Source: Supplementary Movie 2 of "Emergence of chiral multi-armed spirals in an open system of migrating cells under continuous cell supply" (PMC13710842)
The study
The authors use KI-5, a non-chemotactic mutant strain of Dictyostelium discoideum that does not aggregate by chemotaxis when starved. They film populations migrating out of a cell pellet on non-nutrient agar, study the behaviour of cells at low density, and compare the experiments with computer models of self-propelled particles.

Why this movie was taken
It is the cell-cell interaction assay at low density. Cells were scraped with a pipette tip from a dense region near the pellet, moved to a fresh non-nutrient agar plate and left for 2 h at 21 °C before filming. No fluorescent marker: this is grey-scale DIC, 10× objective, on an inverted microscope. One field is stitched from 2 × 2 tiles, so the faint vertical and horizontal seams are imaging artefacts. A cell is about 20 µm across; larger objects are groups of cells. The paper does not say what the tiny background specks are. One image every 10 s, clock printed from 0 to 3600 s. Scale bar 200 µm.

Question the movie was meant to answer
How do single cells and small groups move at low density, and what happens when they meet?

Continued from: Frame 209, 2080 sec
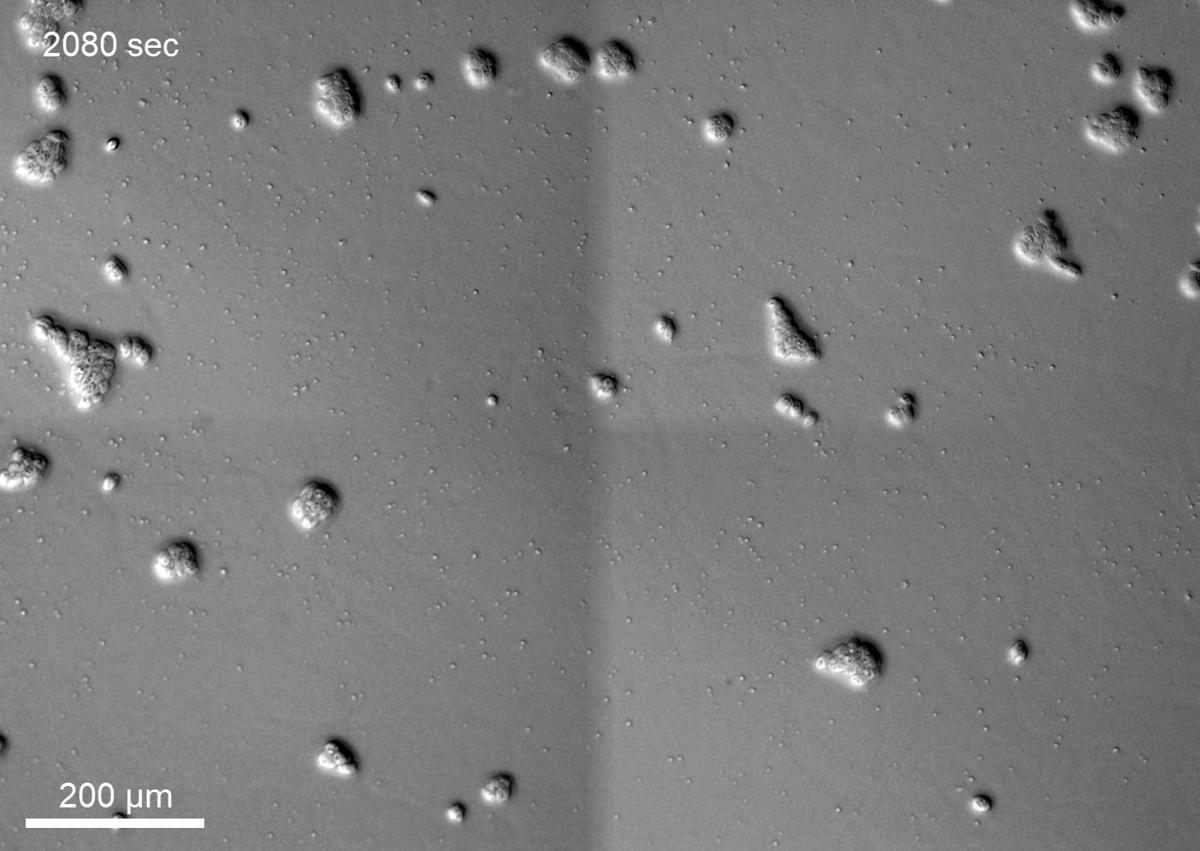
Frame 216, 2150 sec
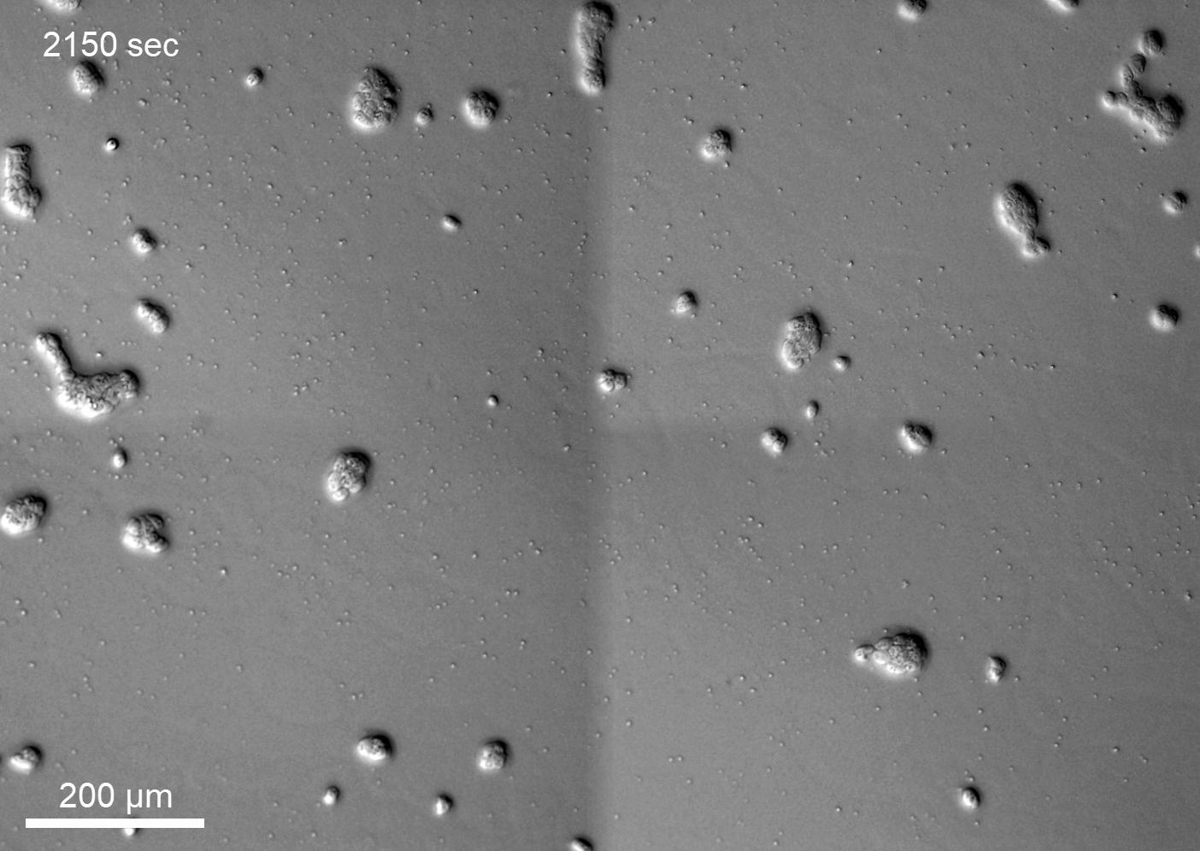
Adhesion here briefly carries tension before it fails. The small unit flanking the large left-edge group had indeed stuck: by 2100 s it drew the group's near corner into a tapered point, and by 2120 s it had come free and moved off. The group then swung its mass away from its narrow arm, ending L-shaped, so its members' traction is probably still divided.

The two top-centre groups met by about 2090 s, were compact by 2120 s, and then elongated toward the edge as one body. Nearby, a large group took in a lone cell between about 2120 and 2140 s. At upper right, neighbouring groups joined into a branched body with thin, beaded arms.

Losses continued: the triangular group became compact, then shed a cell by about 2130 s, while the two small units below it parted by 2120 s. Near the lower edge, the small group that had just taken in a lone cell gave one up again by 2110 s, about 40 s after contact, so absorption can be brief even when it looks complete. The right-hand group drew in its side arm, but by 2150 s had a necked lobe.

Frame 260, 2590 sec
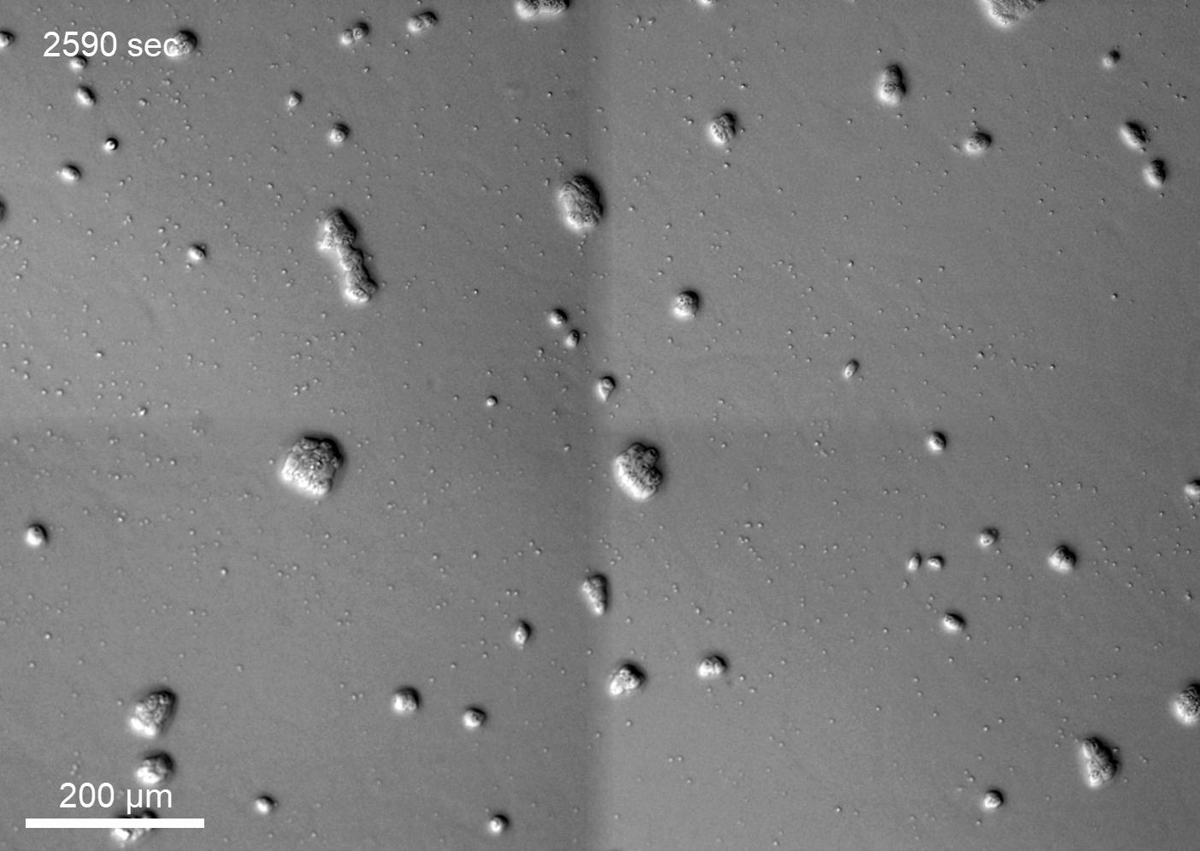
Fission here seems to free a group to travel. The L-shaped group at the left had parted by about 2190 s, with its arm as the separate unit, which supports divided traction. The remaining body was compact by 2300 s and, though its margin kept reshaping, advanced steadily about 200 µm by 2590 s. The triangular group and a large top-centre group also covered more than 200 µm on different courses; the latter took up a lone cell by about 2420 s.

Two compact groups left of centre crawled toward each other for minutes, touched by about 2480 s and formed one rod about 100 µm long by 2520 s. By 2590 s the rod had narrow waists, so its members probably still pull on conflicting headings; they may yet part.

A small unit reached the upper-left stationary body at about 2430 s and crawled over it, then divided by 2500 s into two parts that left on opposite sides. The body had not moved, so an obstacle held to the agar may help part the cells around it. The lower-right group took in a lone cell after 2200 s, stretched into two lobes joined by a file of single cells, and broke there by 2340 s, whereas the upper-right group drew in its necked lobe.

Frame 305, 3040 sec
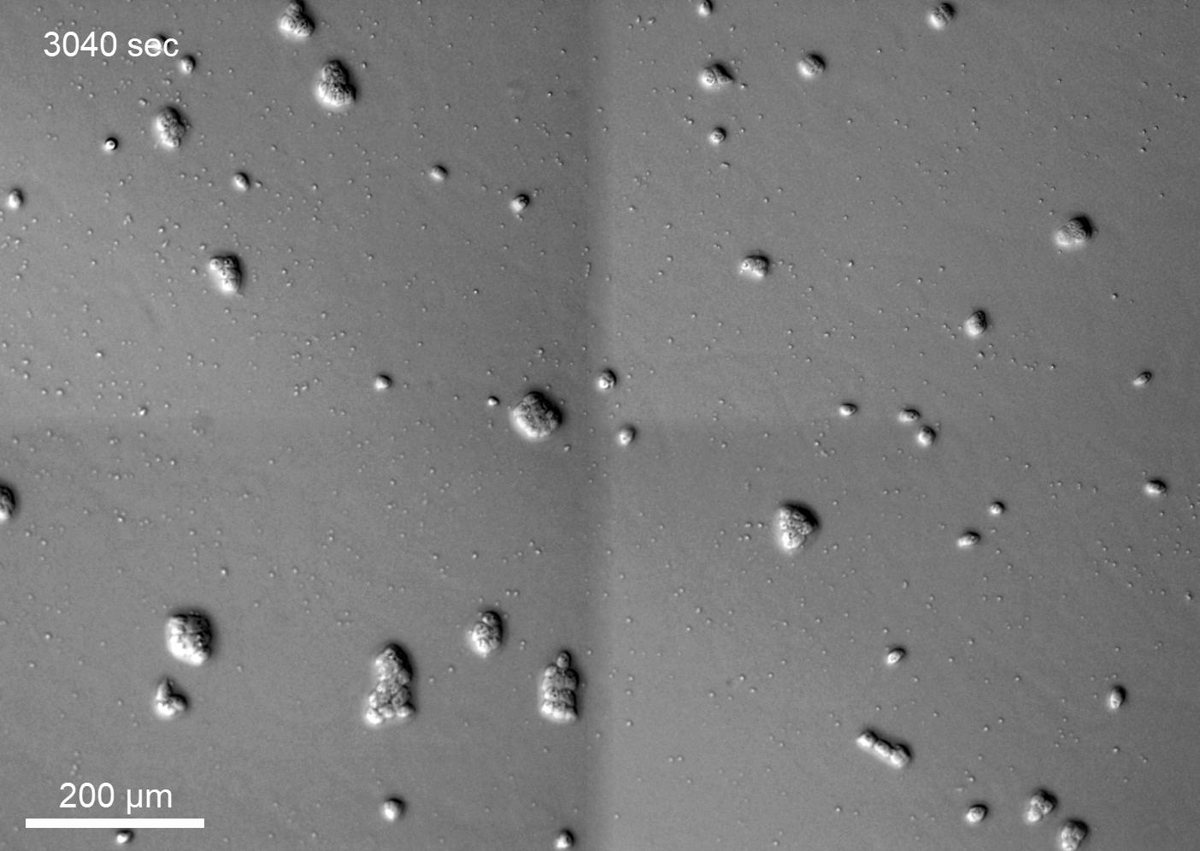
Divided traction is again breaking groups whose contacts have narrowed. The waisted rod left of centre had parted by 2660 s, as suspected. The large group below it, which had travelled intact, grew a side lobe by 2740 s and was two compact bodies by 2820 s. These moved onto diverging courses and were over 300 µm apart by 3040 s, so each daughter probably had its own aligned traction.

Adhesion also made lasting unions. Below centre, two small groups had linked in a row by 2740 s, were compact by 2820 s and were still advancing together at 3040 s. The two lower-left groups became one by about 2680 s, stretched, then apparently took up two small units after 2960 s. Near the lower right, small units formed a short chain, which may be a file or just adhesion.

The top-centre and former triangular groups each covered about 250 µm, so large groups can hold a course for minutes. On its way the top-centre group overran a small unit at about 2900 s, but had left it behind by 2960–2980 s without lasting attachment. The round body at upper left has not moved, and neither has the one dropped near the centre.

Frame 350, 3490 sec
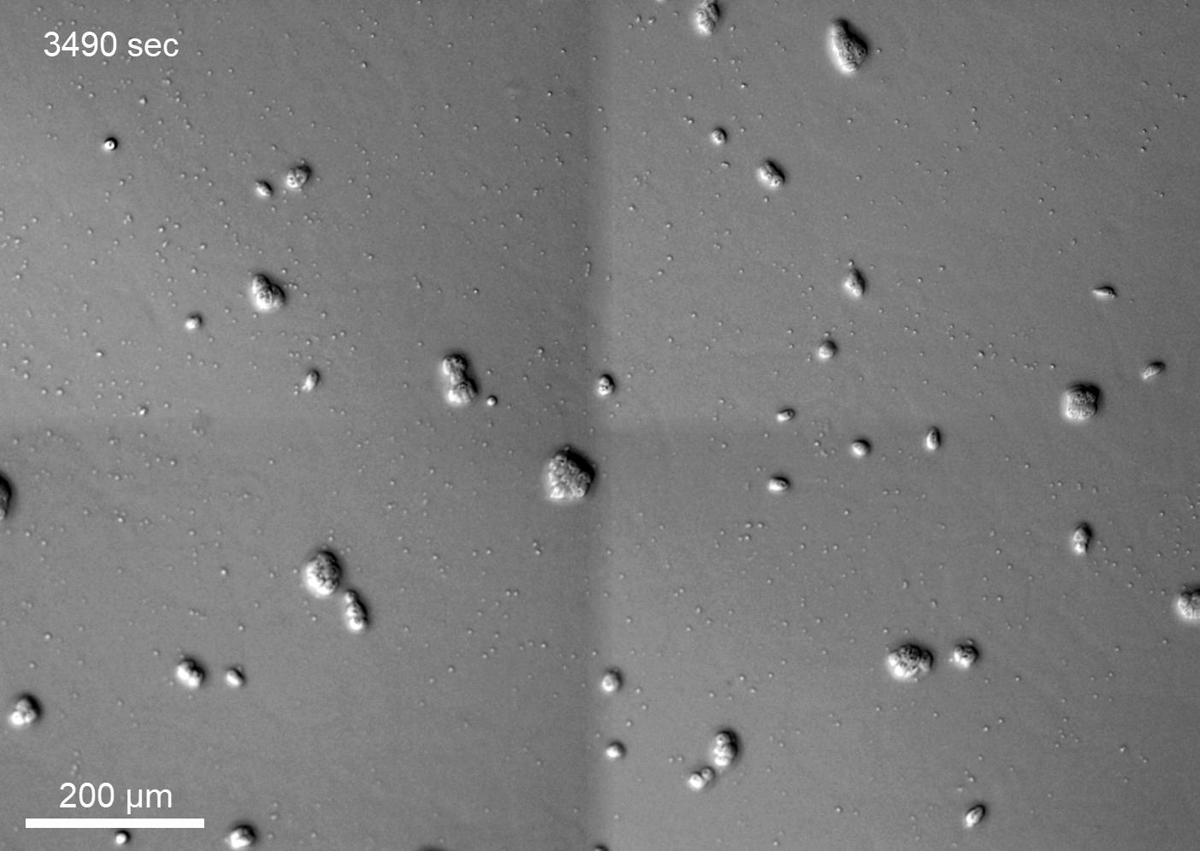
Groups here can pass close together without merging, so cohesion within each one need not mean attraction between them. Below centre, the long group broke up by 3120 s; its main piece became a wedge by 3190 s and closed on the large group coming the other way. They were nearly touching at 3260 s, but a gap remained and they moved apart by 3340 s. The large group then narrowed at the waist and by 3490 s had all but released its rear.

At upper left, one group split by 3420 s, and a daughter then lost a small unit. Its neighbour met a small unit after 3340 s and was a necked body by 3420 s, its lobes still unmerged at 3490 s.

The short lower-right chain bunched by 3120 s, so it was no lasting file. The two clumps beside it joined by about 3100 s and travelled about 240 µm together. The group formed from two small ones below centre moved about 200 µm on another course, then grew a lobe and split by 3460 s, so even a union lasting over ten minutes can come apart. The former triangular group crawled out of the field.

A third round body, nearer the top, also stayed put.

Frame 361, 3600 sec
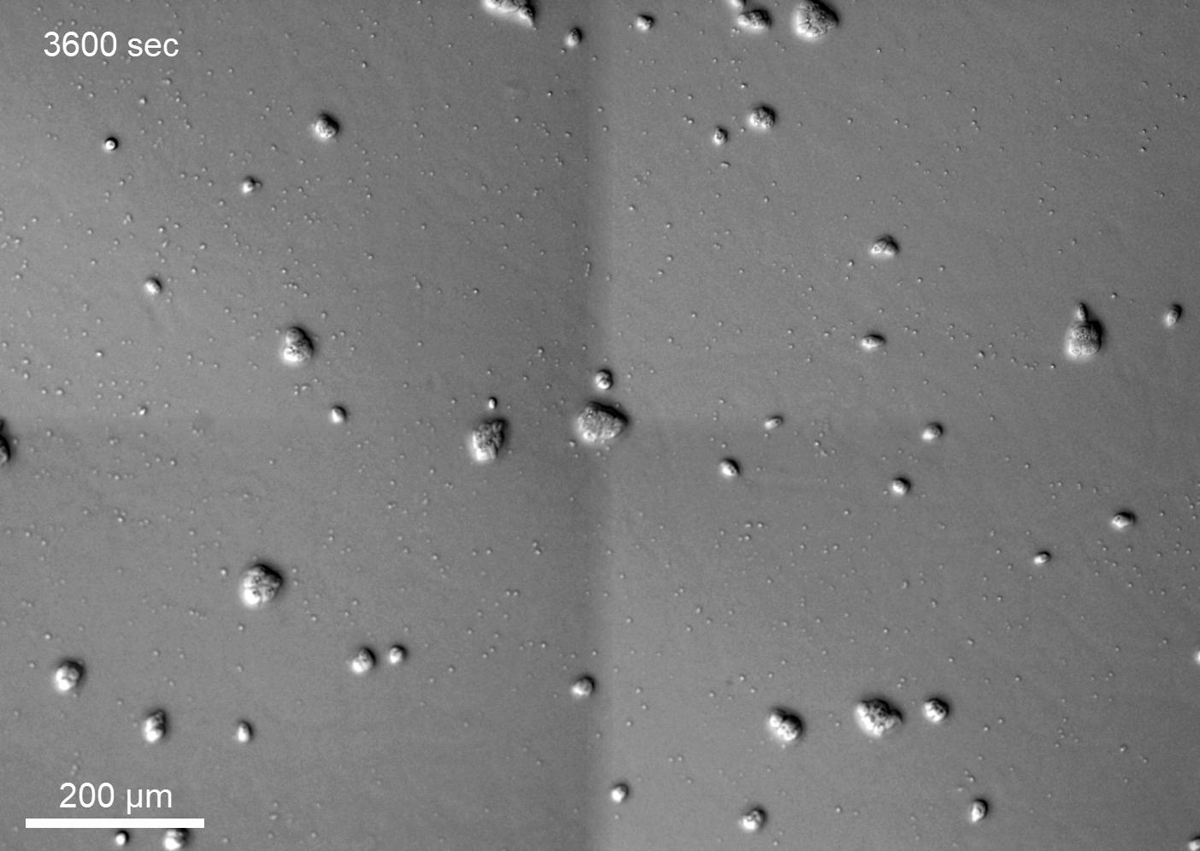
The population ends the hour still exchanging cells, with no sign of settling into one aggregate. The large group left of centre finished releasing its rear unit by 3510 s and moved about 70 µm over the interval. The freed unit stretched and split in two by 3580 s, so its members had probably been pulling in opposed directions too. At right, another small unit split into two cells by 3530 s.

Joining continues alongside. The necked upper-left body, now near the centre, became compact by about 3560 s, so its lobes did merge. On the way it covered the stationary body near the centre, which came out at its trailing margin by 3580 s, still in place. At right, a group advanced about 70 µm and touched a lone cell by 3600 s; whether it will be absorbed is unknown.

Near the lower right, the two sisters of the recent split moved about 70 µm in parallel without closing or much widening their gap. Separation therefore need not leave daughters on diverging headings, so a weak or narrow contact may be enough to part them. Over the hour, contact-dependent adhesion balanced against members' differing traction can explain this turnover without a shared attractant, though the movie does not measure either force.

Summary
Starved KI-5 cells crawl, adhere on contact, rearrange within groups and separate again. At 0 s the field already held lone cells, small clumps and cohesive groups up to about 100 µm long. By 70 s neighbours were moving on different headings, and alignment across the field stayed close to what random headings would give, with no sign of a shared attractant. Contact could become a compact, travelling group quickly: the group below centre had advanced as a wedge by 200 s, but had split at its neck by 310 s. The same cycle recurred at larger scale: the upper-left aggregate was a compact oval at 1440 s, branched at 1560 s, and had lost a lobe by about 1680 s. Some groups nevertheless held together while travelling more than 200 µm (2150–2590 s). At 3600 s joining and splitting were still under way. Adhesion opposed by diverging traction probably explains this turnover, with realignment restoring compactness. Neither force was measured, and cells could enter and leave the field.

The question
Partly answered. Lone cells and groups both crawl independently, and groups can travel as units. Meetings have several outcomes: lone cells are absorbed (40–50 s, lower right), groups merge (100–110 s, top), groups touch and part with a clump changing sides (160–190 s, top), pairs meet and part (310–380 s), and groups pass closely without touching (3260–3340 s). Attached groups may become compact or stretch and split, as at 1560 and 2030–2060 s. Absorption can be brief: near the lower edge a group took in a lone cell by 2080 s and released one by 2110 s. These outcomes are clear. Lasting following is not: files and chains appeared, notably by 820 s, but the candidates bunched or broke, and head and tail could not be identified. Earlier work did find head-to-tail following in KI-5 at low density (PMC7213982). The notes do not establish how often each outcome occurs, and the movie does not show what molecules decide it.

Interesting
1. Groups were somewhat faster and straighter than lone cells: about 0.6 against 0.5 µm/s over 70 s, and about 115–120 against 90 µm net in 200 s. Aligned traction might make groups efficient or persistent; averaging many members' headings could do the same. Confidence is moderate, because tracks break at every merger or split. No consistent left or right turning was resolved, but a bias of 1–2° per minute could be missed. Longer tracks of isolated cells and groups would test both.

2. The final frame has no group near 100 µm. Large groups became rare (about 11 above 3000 µm² at the start, 1 at the end), while the number of units in view stayed near 40 and the area they covered fell by over a third. Loss of large groups from the field may therefore explain the shift as well as fission does. Confidence is moderate for the shift, low for its cause. Count events in an enclosed or larger field, varying density and adhesion (for example, *tgrB1* mutants).

3. Groups crawled over a round body at upper left without displacing it (same place at 0 and 3600 s). It may be a dead or quiescent cell. Anchoring is not universal: a second body left its site between about 840 and 1020 s while cells were passing over it, and by 1480 s a similar body was left about 70 µm away by a group that formed in that region, where it then stayed. It was probably carried, but could not be followed inside the group. Viability staining and continuous tracking would help.

